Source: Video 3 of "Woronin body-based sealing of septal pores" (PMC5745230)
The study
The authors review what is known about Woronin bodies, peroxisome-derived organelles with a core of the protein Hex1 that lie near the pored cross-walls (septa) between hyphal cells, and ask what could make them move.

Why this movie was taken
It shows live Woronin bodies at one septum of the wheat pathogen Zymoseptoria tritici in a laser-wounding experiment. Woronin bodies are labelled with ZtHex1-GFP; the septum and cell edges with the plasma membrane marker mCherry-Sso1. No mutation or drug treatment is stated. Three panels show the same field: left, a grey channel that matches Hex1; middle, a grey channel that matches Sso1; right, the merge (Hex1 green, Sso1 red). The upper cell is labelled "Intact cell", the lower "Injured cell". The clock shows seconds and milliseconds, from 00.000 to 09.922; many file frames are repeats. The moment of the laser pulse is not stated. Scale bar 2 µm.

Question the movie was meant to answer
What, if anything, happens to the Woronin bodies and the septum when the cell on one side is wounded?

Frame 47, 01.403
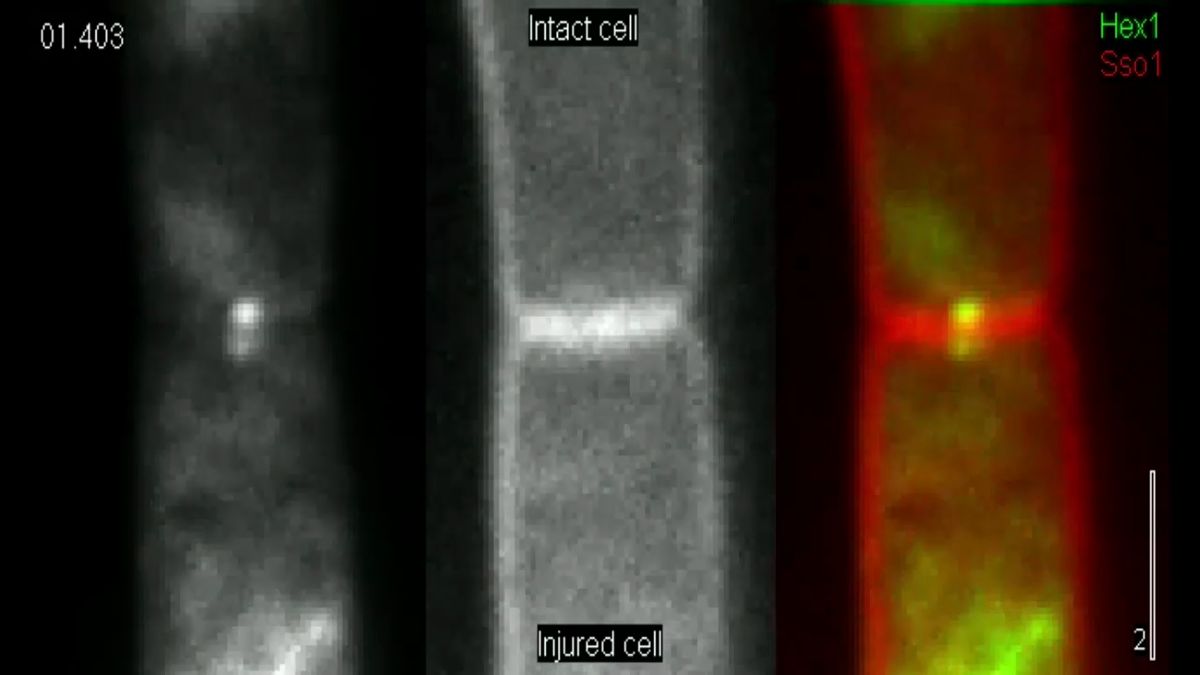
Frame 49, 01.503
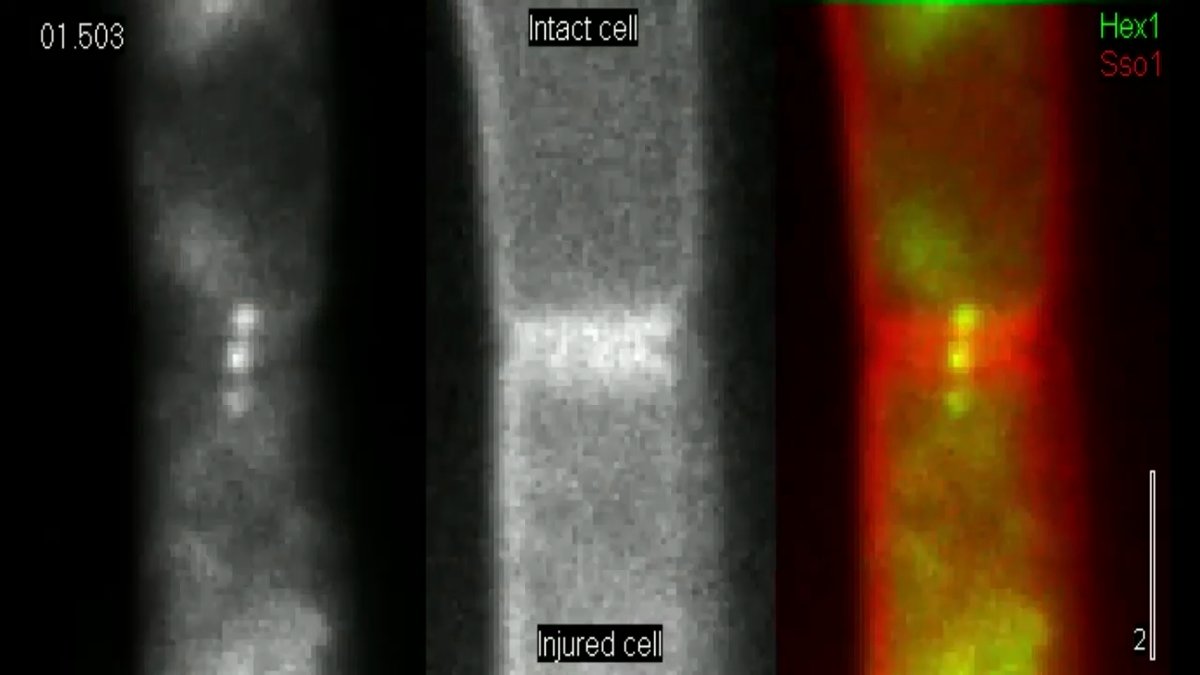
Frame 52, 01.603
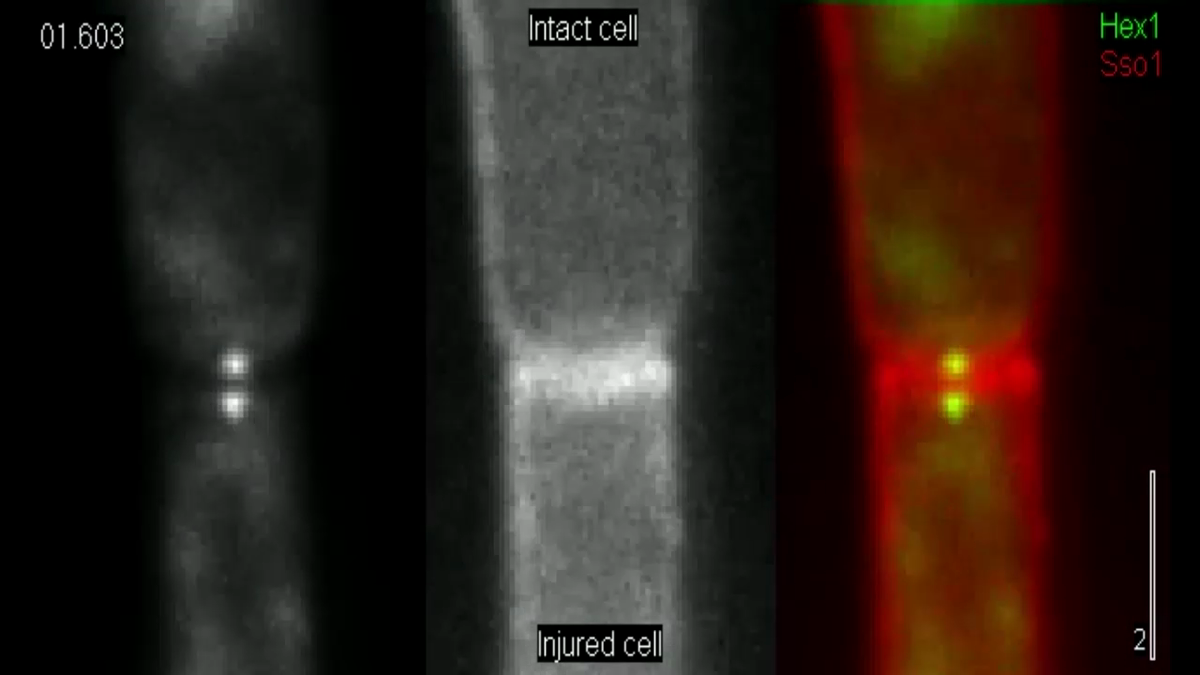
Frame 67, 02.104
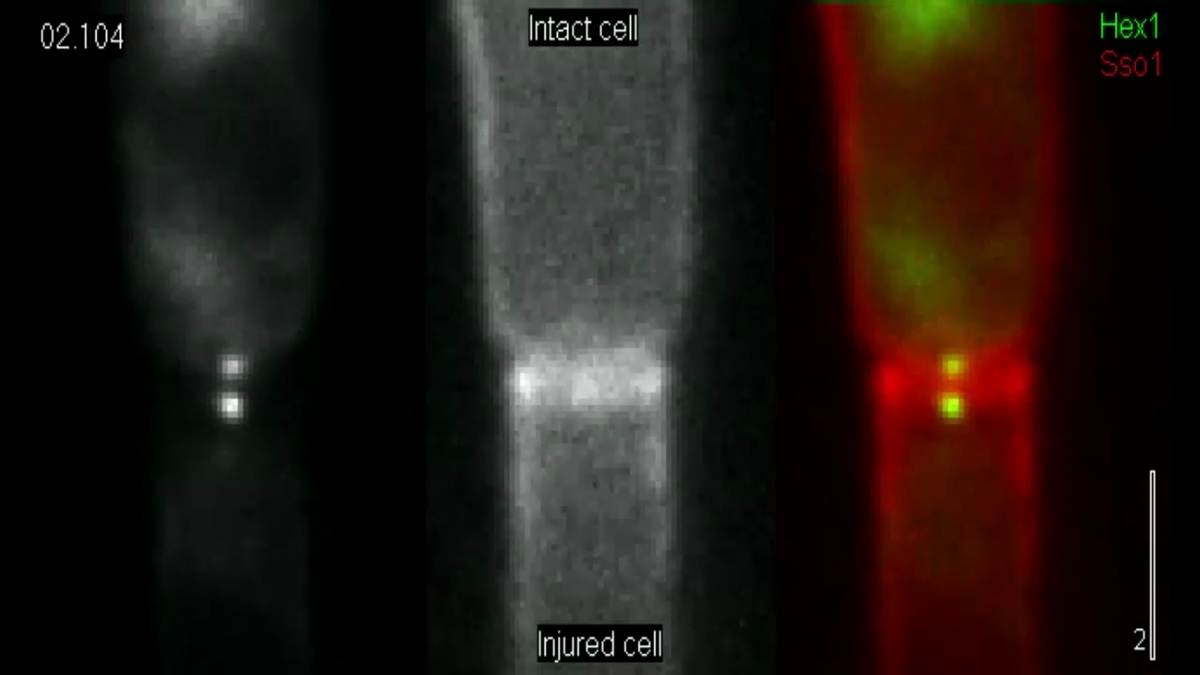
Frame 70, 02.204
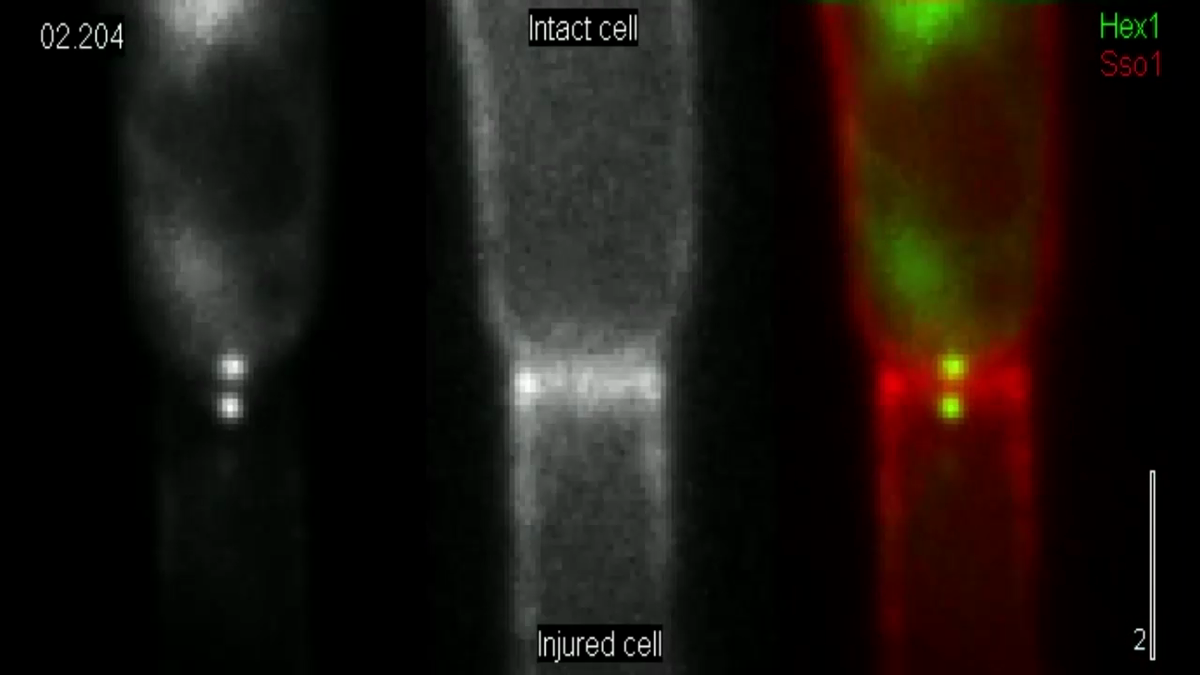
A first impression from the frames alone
During the collapse the intact-side Woronin body ends deeper inside the septal membrane signal and stays there. Seen: before wounding the two Hex1 spots straddle the Sso1 band about 0.33 µm apart. After the jump (01.403 to 01.603) both have travelled with the septum, but the intact-side spot sits deeper in the band and the injured-side spot at its far edge, about 0.43 µm apart, until 09.922. The intact cell keeps its width and its Hex1-labelled contents. Established: in other laser-wounded septa of this species, intact-side bodies usually plug the pore (PMC5656841). Inference: one-sided plugging is complete within about 0.2 s, faster than most motor transport over this distance would need to be, so pressure-driven flow is the likely force. The fact that two spots remain, rather than merging into one central spot, is notable. Sealing may need only one member of an intact-side cluster.

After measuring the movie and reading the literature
Septum jumps; plugging itself is not seen
In the one septum filmed, the cross-wall jumps about half a micrometre toward the burst cell carrying both clusters of pore-plugging bodies, and the intact-side cluster looks deeper mainly because the membrane signal spreads around it; the authors already describe this movie as one-sided plugging.

When one cell of a fungal filament bursts, Woronin bodies must close the pore in the cross-wall. The reader proposed that the intact-side body sinks deeper into the septum within 0.2 s, stays there, and so reveals flow-driven plugging. Everything below concerns one septum, wounded once.

Two limits come first. Plugging cannot be tested directly here: the plate is not separately labelled and there is no electron micrograph of this cell. And my own first explanation, simple bowing, failed as a full account: measured curvature is small and later reverses, and a simulated dome barely widens the band.

The event itself is real. Between 1.4 and 1.6 s the septum and both spots jump about 0.5 µm toward the wounded cell, and one exposure shows old and new positions in both channels. Spot separation rises from 0.33 to 0.42-0.45 µm and stays there.

Lasting depth depends on the ruler. From the band's intact-side edge, the intact spot goes from 0.05 to 0.18 and then 0.14 µm. But the band itself spreads from 0.46 to 0.62 µm. From its centre, the spot moves in by 0.04-0.06 µm at first; a side-column reference gives 0.14 µm. This lasts in only one of three centre measures. The injured-side spot moves more, outward. Tilt in depth could widen the band, but should not by itself lengthen the separation. The cause of the spreading remains open.

Is a plugging body visible? At 1.6-2.0 s no spot midway between the clusters is found, although an added spot of 30% of a cluster is recovered. A body closer than about 0.1 µm to the intact cluster would be missed. So the movie neither shows nor excludes plugging. Two persistent spots are expected: each contains several bodies, and by electron microscopy one plugs while its companions hardly move.

The speed argument also fails. Nearly all the fast motion is the whole septum's, so it reports loss of pressure, not Woronin body transport. Flow may still be the force, as the authors suggest for about 85% of closures; drugs against the cytoskeleton and respiration did not prevent closure in the earlier study.

Nothing substantial is new. The caption of this video already gives septal bending, intact-side plugging and retained injured-side bodies. PMC5656841 adds slight outward movement and a flexible linker. What remains is the time course of a 0.1 µm separation in one septum, with no second wounding movie here to repeat it.

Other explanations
(1) Bowing alone. For: caption; small central displacement at 1.6-2.0 s (about 8 px). Against: column-by-column curvature is 0.036±0.020 µm at 1.6-2.0 s versus 0.014±0.005 before, then turns negative (-0.060, -0.078). A simulated dome with sag up to 0.45 µm widens the band only from 0.465 to 0.54 µm, not 0.62-0.78. About 0.1 as sole cause; a contributor just after the wound.
(2) Septal tilt in depth. For: simulated 30 degree tilt gives 0.64-0.71 µm width. Against: tilt alone should shorten, not lengthen, the projected distance between clusters on the pore axis; off-axis clusters could escape this. About 0.4 as cause of the widening.
(3) Intact-side cluster truly moves in as one member plugs. For: transient inward shift of 0.04-0.14 µm; caption. Against: no mid-position spot at 1.6-2.0 s where an added 0.3-cluster spot is recovered; shift mostly not lasting. About 0.25 as main cause of the visible deepening.
(4) Injured-side cluster pulled outward by bleeding on a flexible tether. For: most displaced while injured-side haze remains, partial return after; earlier paper reports this kind of movement. Against: tilt with off-axis clusters is not excluded. About 0.5 as cause of extra separation.
(5) Channel delay. Against: simultaneous imaging in the parent study, both channels doubled in the same image. Under 0.05.
(6) Fast flow proved by 0.2 s timing. Against: nearly all of that motion is of the whole septum; speed does not separate flow from tether contraction.

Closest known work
PMC5656841 (opened) is nearest: same species, markers and laser wounding. Same: septum bends toward the dead cell; bodies entered the septum in all 58 experiments; intact-side bodies usually plug; injured-side bodies stay or move slightly away (Fig. 2f legend), on a flexible linker (Movie S7 legend). By EM one body plugs (n = 20) and the others hardly move; light-microscope spots contain several bodies. Differs / left as new: only the 0.1 s time course of separation and band width in one septum. Its figures and movies could not be viewed, only legends and text.
PMC5745230 (opened): the source.
PMC5345055, PMC2690989 (search hits only, not opened): Lah/Leashin tethers; no wounding kinematics seen in the abstract text shown.

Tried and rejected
My first account, that bowing explains the thicker band: curvature measurement and dome simulation went against it. My first free-position third-spot fit gave spots before wounding too; replaced by a mid-position fit with an added-spot control. Brightness as a count of bodies: rejected for likely display rescaling. Sealing time from haze: injured side 39 at 1.6 s, 24 at 2.0 s, 3 at 2.8 s, intact side 16-33 display units; fits sealing, cannot date it. A check gave no output and was redone. The simulation is a simple blurred plate, a guide only.

